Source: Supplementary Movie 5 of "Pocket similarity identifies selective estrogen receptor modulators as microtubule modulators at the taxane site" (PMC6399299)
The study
The authors compare binding pockets computationally to look for drug-like compounds that might act on the taxane site of beta-tubulin, then test a set of selective estrogen receptor modulators (SERMs) on purified tubulin and on cultured hTERT-RPE1 human epithelial cells.

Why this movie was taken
It is one of a set following growth and survival of cells under different treatments, including a DMSO control. Here hTERT-RPE1 cells are treated with 50 µM 5C7, a tamoxifen analogue. YOYO-3 dye, used to score dead cells, should be the red signal. A green fluorescence channel was also recorded, but the text does not say what the green label is. Single panel, IncuCyte Zoom live imaging, 10x objective, 37 °C. Drug and dye were added 20–30 min before the first image. The printed clock runs from day 0, 0:00 to day 2, 4:00 (52 h) over 14 frames, about 4 h apart if evenly spaced. Field 1.70 x 1.27 mm; scale bar 300 µm.

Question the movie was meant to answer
Do cell number, cell shape and YOYO-3 staining change during treatment with 5C7, and if so, when?

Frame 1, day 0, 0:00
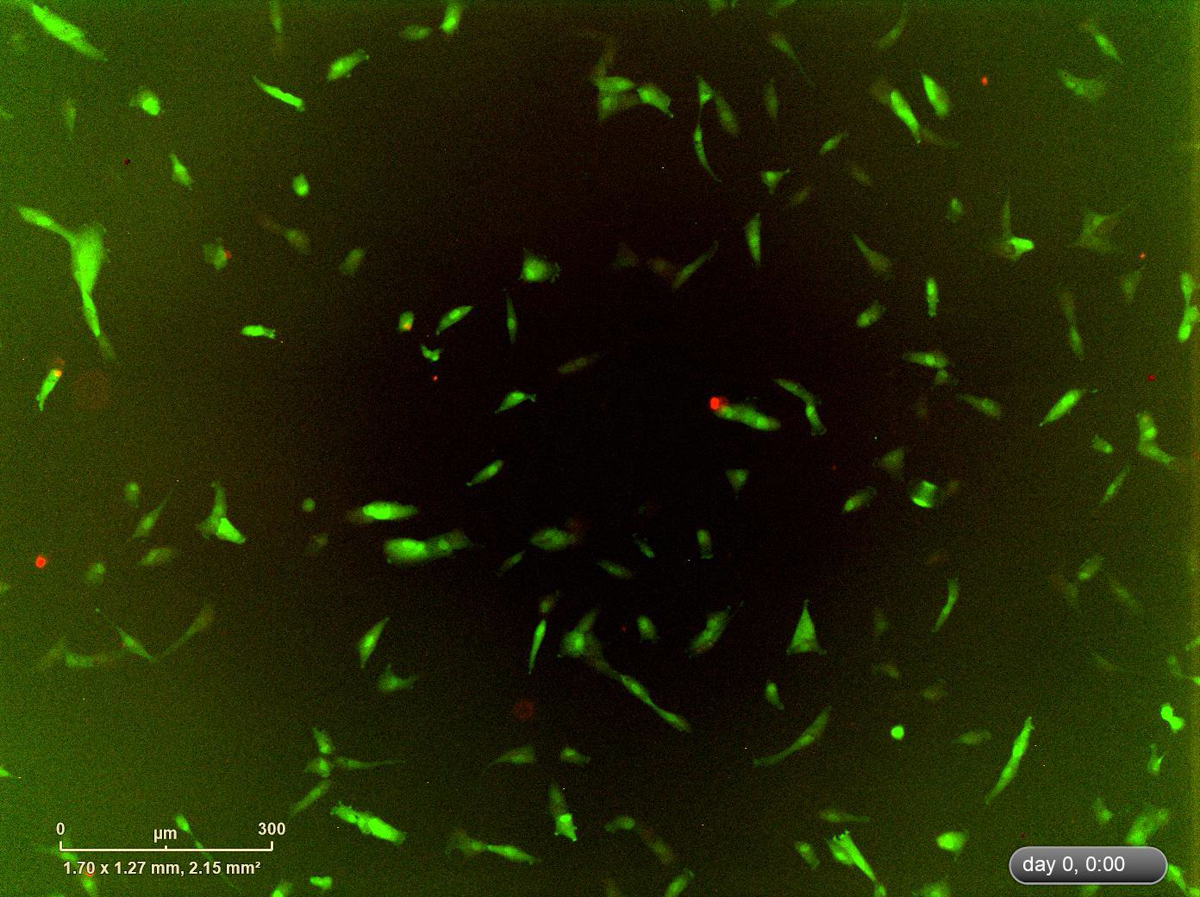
These are hTERT-RPE1 cells, telomerase-immortalised retinal pigment epithelial cells that normally attach, spread, crawl and divide until they fill the dish. Their microtubules, polymers of alpha/beta-tubulin, help maintain elongated shapes, carry cargo and build the mitotic spindle. The experiment asks what 50 µM 5C7, a tamoxifen analogue considered as a possible taxane-site ligand, does to cell growth, shape and survival. Taxanes are known to stabilise microtubules and stall mitosis, but lipophilic amines like tamoxifen can also injure membranes and lysosomes at tens of micromolar, so death alone would not identify tubulin as the target. YOYO-3 is excluded by intact cells and fluoresces on nucleic acid once the plasma membrane fails.

After 20–30 min in drug, most cells still hold their membranes closed: well over a hundred sparse cells keep the unspecified cell label, while only about five compact bodies stain strongly with YOYO-3, one of them against an elongated, still labelled cell. The DMSO-treated culture starts with about as many, so these few probably died during plating or handling. Most cells are spindle-shaped or triangular, so they remain attached and polarised. Several end in blunt, ragged edges. DMSO-treated cells have the same edges, so these are probably ruffling lamellipodia, the sheets with which cells crawl, rather than early retraction. Label intensity varies widely between cells, probably reflecting unequal expression or loading.

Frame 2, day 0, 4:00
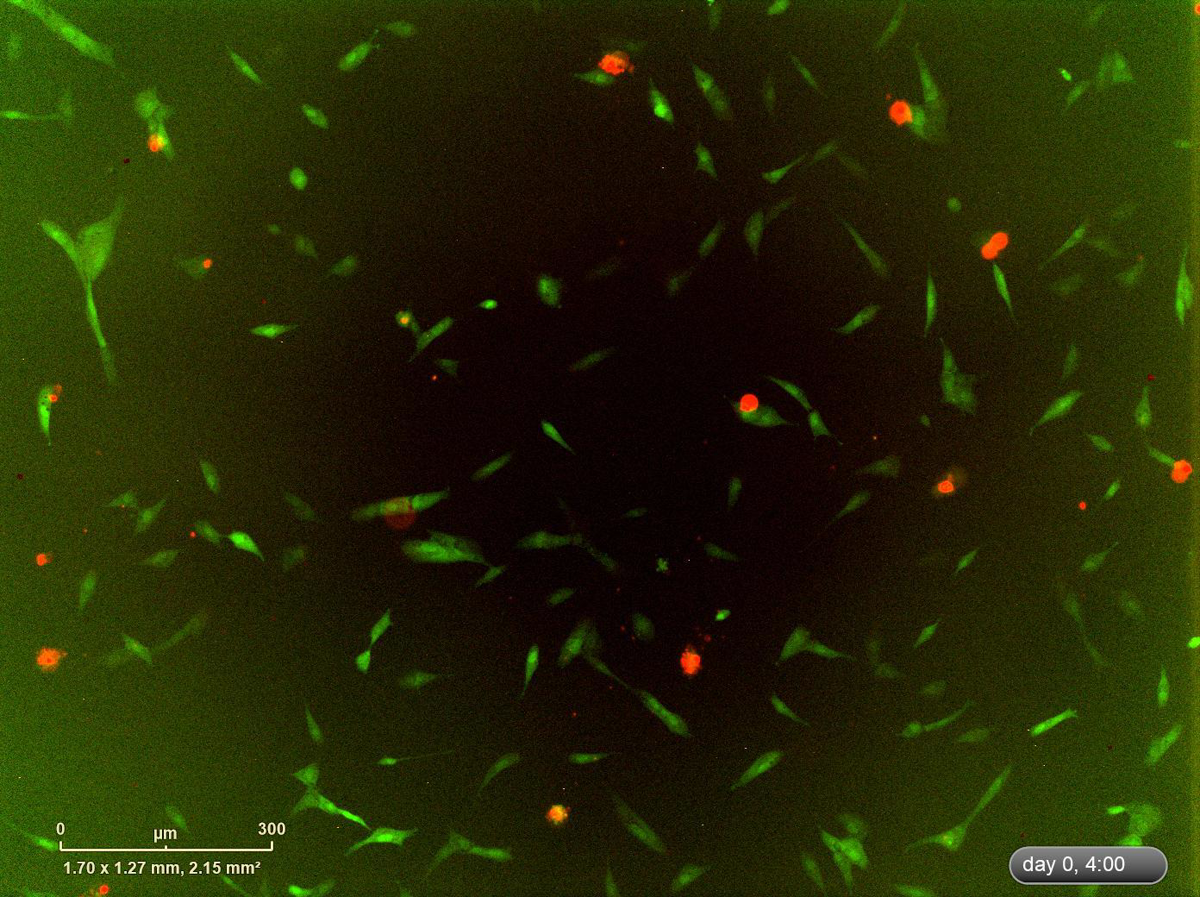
A minority of cells have lost membrane integrity over these four hours, and the rest have largely stopped crawling. About sixteen bodies now stain strongly with YOYO-3, up from about five. Several are rounded and lumpy, one with small stained fragments scattered beside it, which suggests blebbing and break-up, possibly apoptosis followed by late membrane failure. One near the bottom still carries the cell label with YOYO-3, so it probably became permeable recently. In the DMSO-treated culture the count stays at about five, so most of this loss goes with the treatment. Scattered death argues against immediate, wholesale membrane lysis by 50 µM 5C7.

The survivors remain attached as slim spindles, but many of the blunt, ruffled ends seen at the start have given way to smooth, tapered tips. They also stay close to where they were: their outlines overlap those at 0:00 about three times as much as in DMSO, where cells crawl away and keep ruffled fronts. Lost lamellipodia and stalled migration are therefore probably the first general response, before rounding. Their label is dimmer without YOYO-3 entry, perhaps through bleaching, reduced expression or probe loss. Cell number shows no obvious rise.

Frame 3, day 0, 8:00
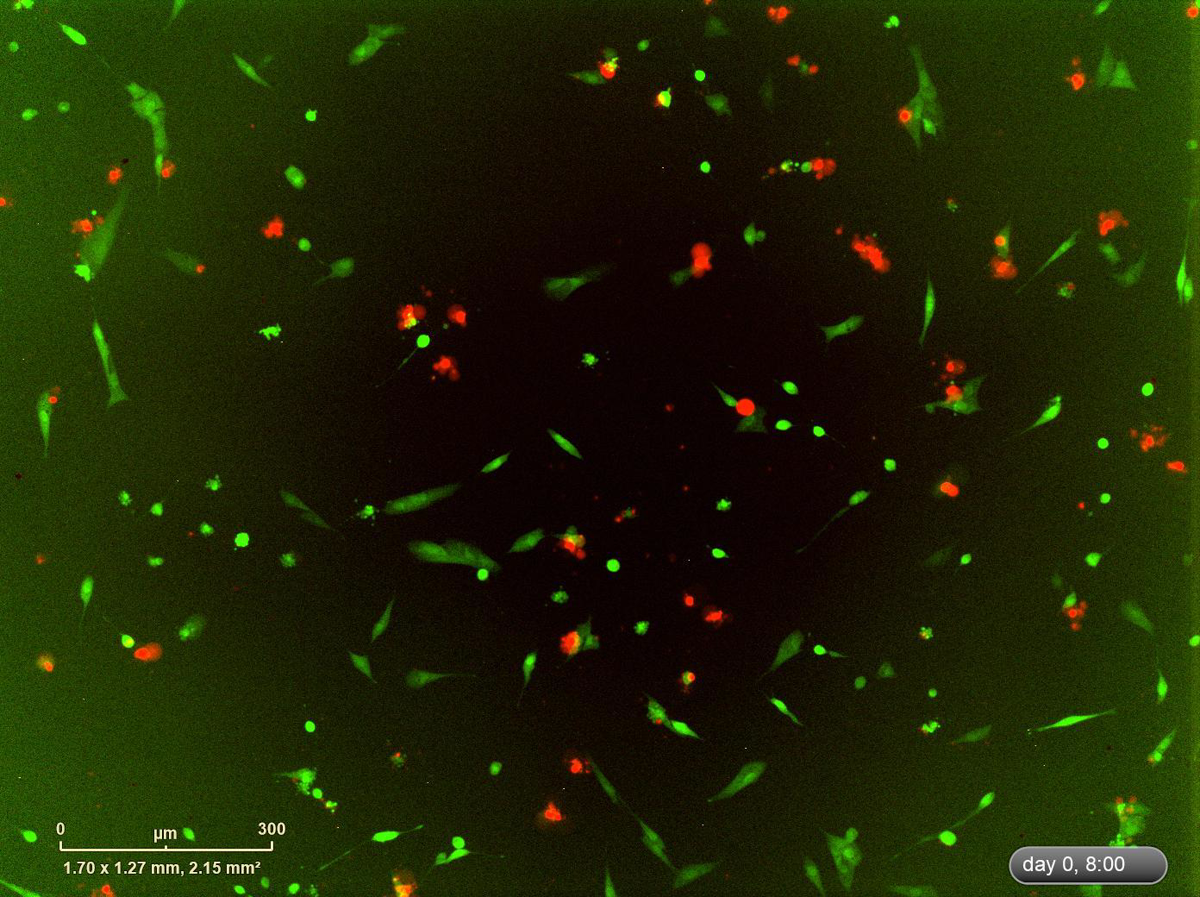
The culture has turned from scattered loss to widespread collapse, with cells pulling in their processes and rounding while many membranes still hold. Dozens of cells that were probably spread spindles four hours ago are now compact spheres or teardrops, some trailing one thin process. Others are knobbly and blebbed, yet retain their label and exclude YOYO-3. Rounding packs the label into a thicker body, so their brightness need not mean more expression.

YOYO-3-positive bodies have roughly tripled, many as lobed clusters, and a few carry both signals. Shape failure preceding leakage fits apoptosis: actomyosin contraction and blebbing first, membrane rupture later. It argues further against direct lysis, though caspase activity is not measured. Smooth spheres could instead be mitotically arrested, as expected of a taxane-like drug, but blebs and lopsided tails make general retraction likelier for many.

Spread spindles persist, so sensitivity is uneven; retraction became widespread only after 4 h.

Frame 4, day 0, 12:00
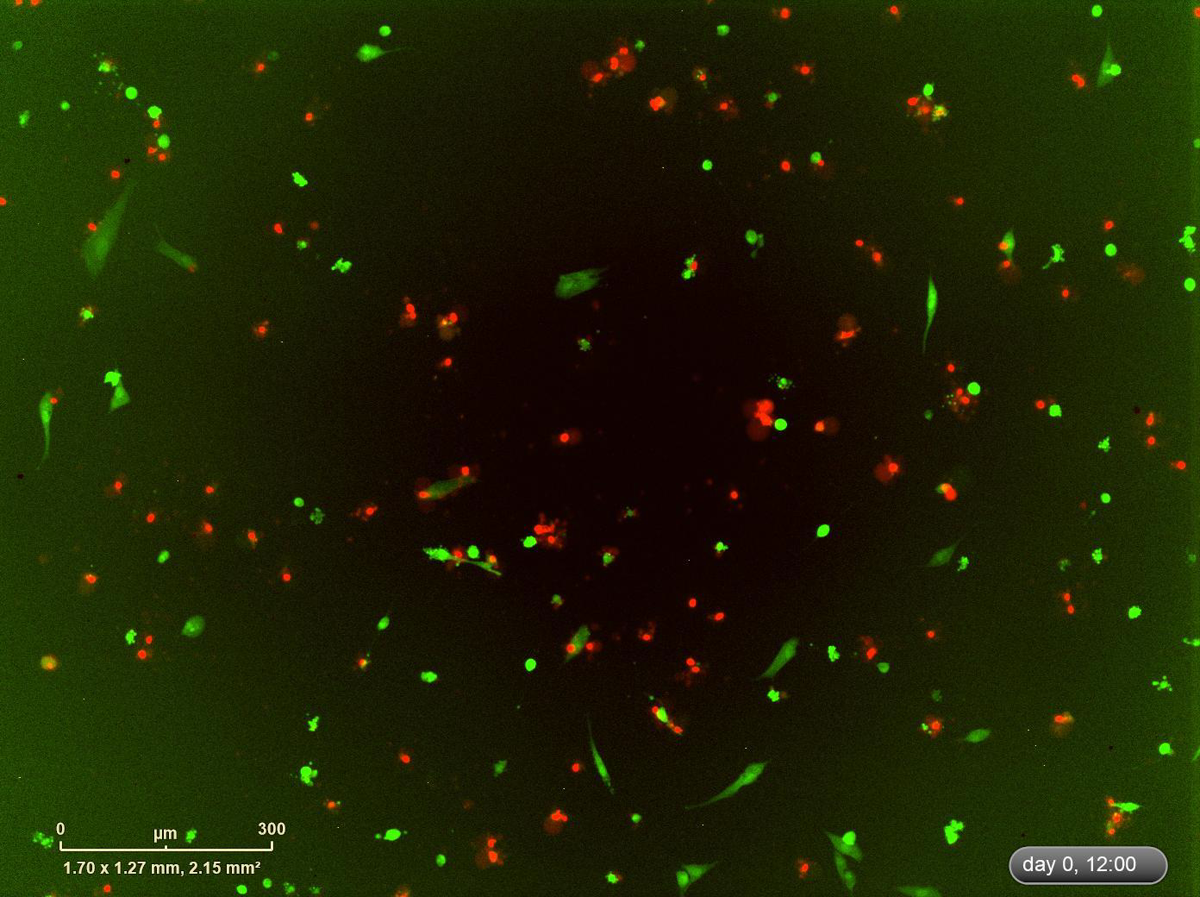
Cells that had rounded and blebbed are now losing membrane integrity, and the spread population has fallen from roughly fifty or sixty to roughly twenty. In the left-centre cluster, several knobbly, label-positive cells have given way to YOYO-3-positive bodies with little cell label at nearly the same places. This supports the order of shape failure, then leakage, and suggests that a soluble label escapes as the membrane opens.

Many stained bodies are now small, bright cores, some with a faint swollen halo that also stains weakly with YOYO-3. They are probably condensed nuclei beside ballooned cytoplasm that has lost the cell label but holds some nucleic acid, RNA or leaked DNA, as in late apoptosis turning into secondary necrosis, though primary necrosis could look similar. Several large lobed clusters from 8 h have also shrunk to such cores.

One smooth sphere near the centre appears to have become blebbed and partly stained, so at least some spheres were not stably arrested in mitosis. A few flat or spindle-shaped cells remain almost in place, still excluding YOYO-3, so sensitivity stays uneven.

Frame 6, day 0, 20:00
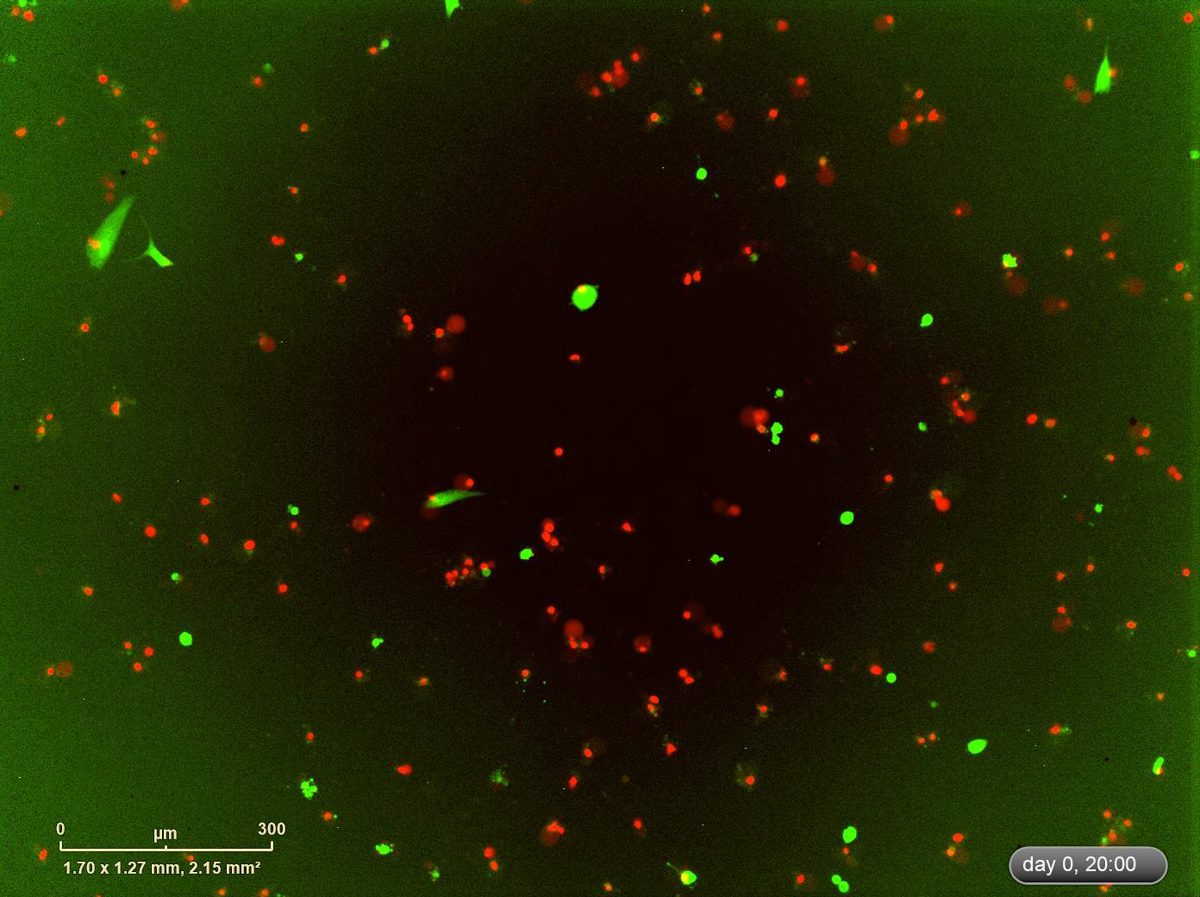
The cells that still looked spared at 12 h are now collapsing too, so much of the uneven sensitivity I noted was delay, not resistance. Only about five of roughly twenty spread cells keep a flat or tapered shape. The broad cell above centre has contracted into a large sphere with fine spikes, probably retraction fibres. A spindle below centre first shortened into a plump teardrop that still excluded YOYO-3, then gave way to a stained remnant, completing shape failure and leakage within eight hours.

Most rounded cells have also lost their label and become YOYO-3-positive, many as small cores beside pale, swollen halos, consistent with secondary necrosis. The pace varies: one blebbed body nearby still holds its label. One smooth sphere beside the central stained cluster became lobed only after 16 h, while another remains smooth. Prolonged mitotic arrest could explain such spheres, but chromatin is not visible. I see no divisions replacing the losses.

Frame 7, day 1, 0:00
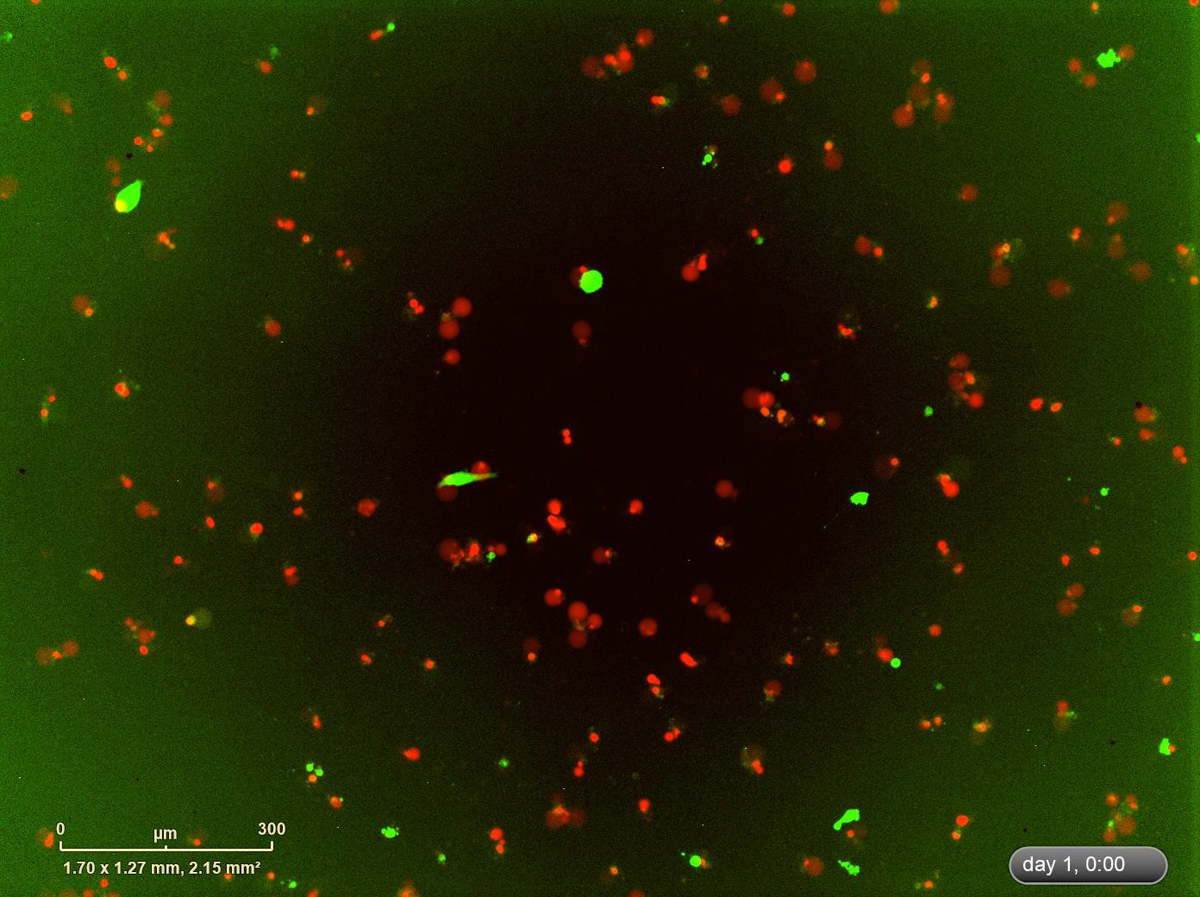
Nearly all the last holdouts are contracting, and cells that had already rounded continue to lose membrane integrity. Of the few spread cells left at 20 h, the broad one at upper left has shortened into a teardrop, its thin-tailed neighbour has become a YOYO-3-positive remnant, and the upper-right cell is now a lobed mass. Only the left-centre spindle clearly keeps tapered ends, and even it is narrower and brighter, probably as it thickens. One cell goes the other way: a compact, rounded body near the bottom has stretched from about 26 to 47 µm while excluding YOYO-3, so rounding is not always the last change of shape.

Smooth spheres are failing too. The one right of centre has become lobed, and the one at lower left now has a stained core in a pale halo with residual label. This makes stable mitotic arrest less likely for them, though death after arrest remains possible. The large central sphere has lost its spikes but still excludes YOYO-3.

Many dead cells have begun to balloon into rounder, diffusely stained spheres: total YOYO-3-positive area has grown by about half since 20 h, while the number of stained bodies has barely risen. Water entry and nucleic acid spreading out of condensed nuclei would explain this.

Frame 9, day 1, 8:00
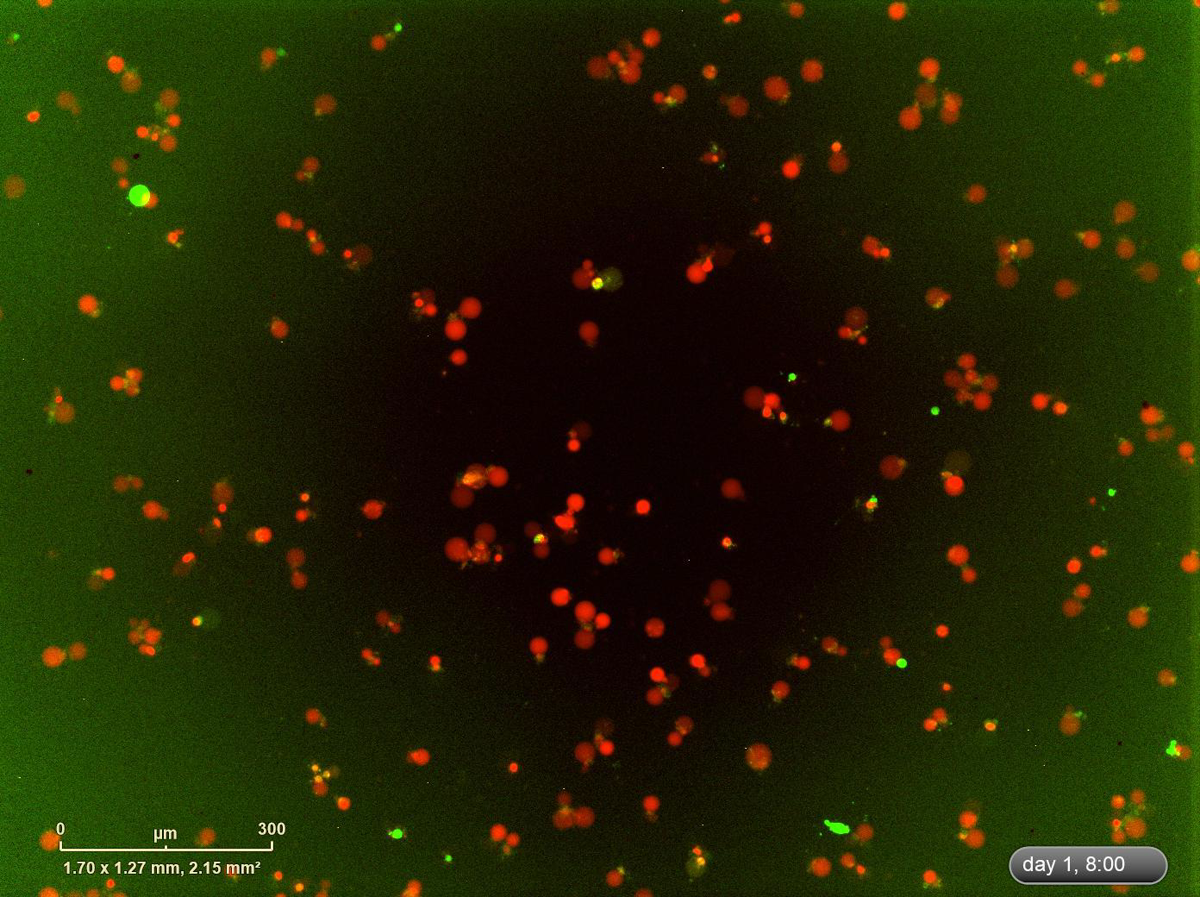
Almost all the last intact cells have run through the same sequence, and killing is now nearly complete. The left-centre spindle, the last clearly tapered cell, thickened and shortened while excluding YOYO-3, then became a mottled stained remnant within the next four hours. The large central sphere had already ruptured by 4:00, leaving a stained core beside a halo whose cell label then faded, consistent with leakage. The upper-left teardrop rounded up but still holds its label; the stained patch at its edge may belong to the adjacent corpse. The cell near the bottom that had begun to stretch reached about 52 µm as a smooth, curved bar at 4:00, then shortened to about 40 µm with ragged ends. It stays label-positive, so it probably can still move its cortex, but it has not flattened.

Most other change is in the corpses. Compact stained cores are giving way to larger, smoother spheres, some evenly stained, suggesting that osmotic swelling continues while condensed chromatin loosens or disperses. YOYO-3-positive area grows by more than half in these eight hours while the number of stained bodies hardly changes. I see no divisions or renewed spreading, so there is no sign of recovery.

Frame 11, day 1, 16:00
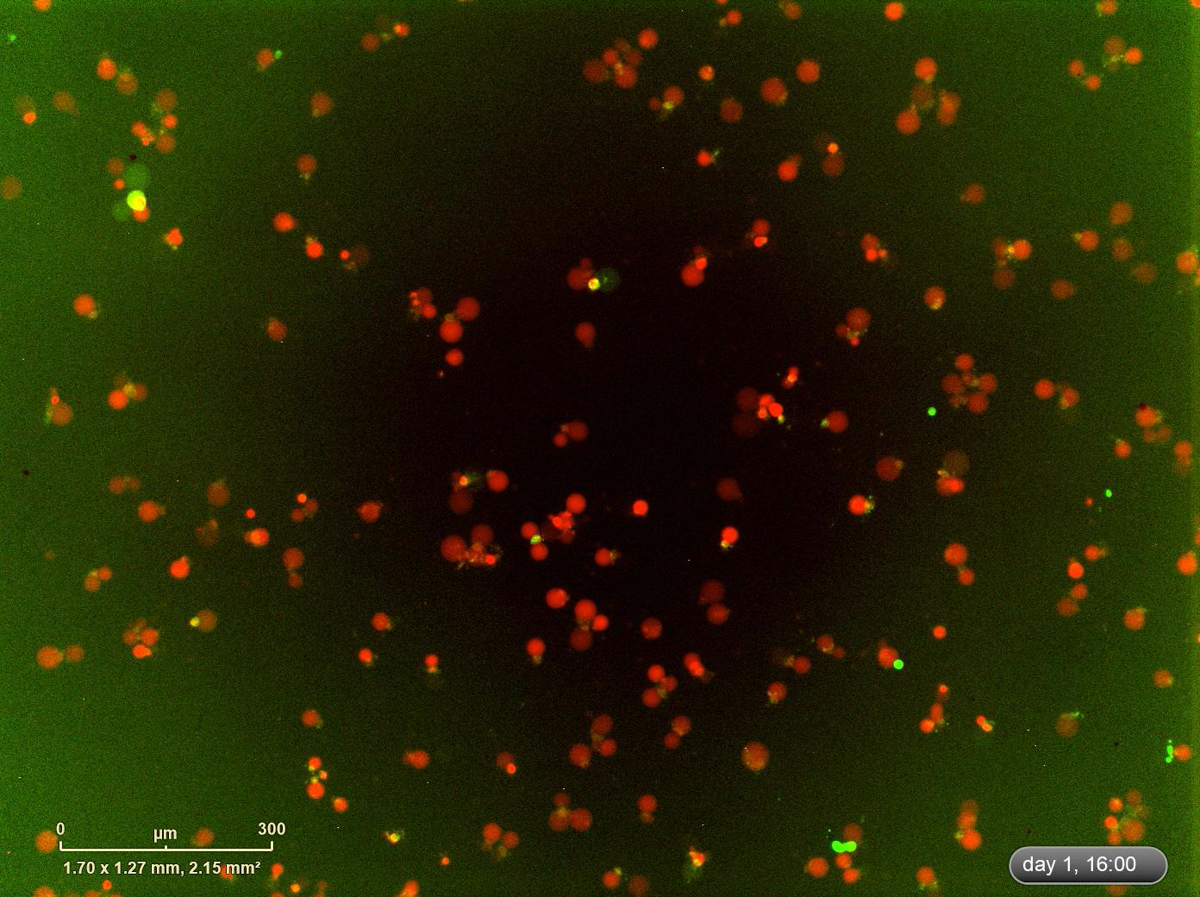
Membrane failure has reached nearly all the remaining intact cells. The rounded upper-left cell became YOYO-3-positive by 12:00 and put out two pale, label-containing balloons, so it survived the neighbouring corpse but followed the same path. Its compact body still holds both signals at 16:00, so some label is probably bound or trapped rather than freely escaping.

A small label-positive body right of centre, and another at lower left, also took up YOYO-3 by 12:00. The ragged cell near the bottom stretched once more by 12:00, then drew in to two joined lobes that still exclude YOYO-3, as do a few small bodies that could be shrunken cells or sealed fragments.

Corpses keep swelling: the small core right of the central group gained a swelling beside it by 12:00, now a bright sphere, probably as water enters and nucleic acid spreads from condensed chromatin. Sphere growth therefore reports corpse breakdown rather than new deaths. I see no division or renewed spreading.

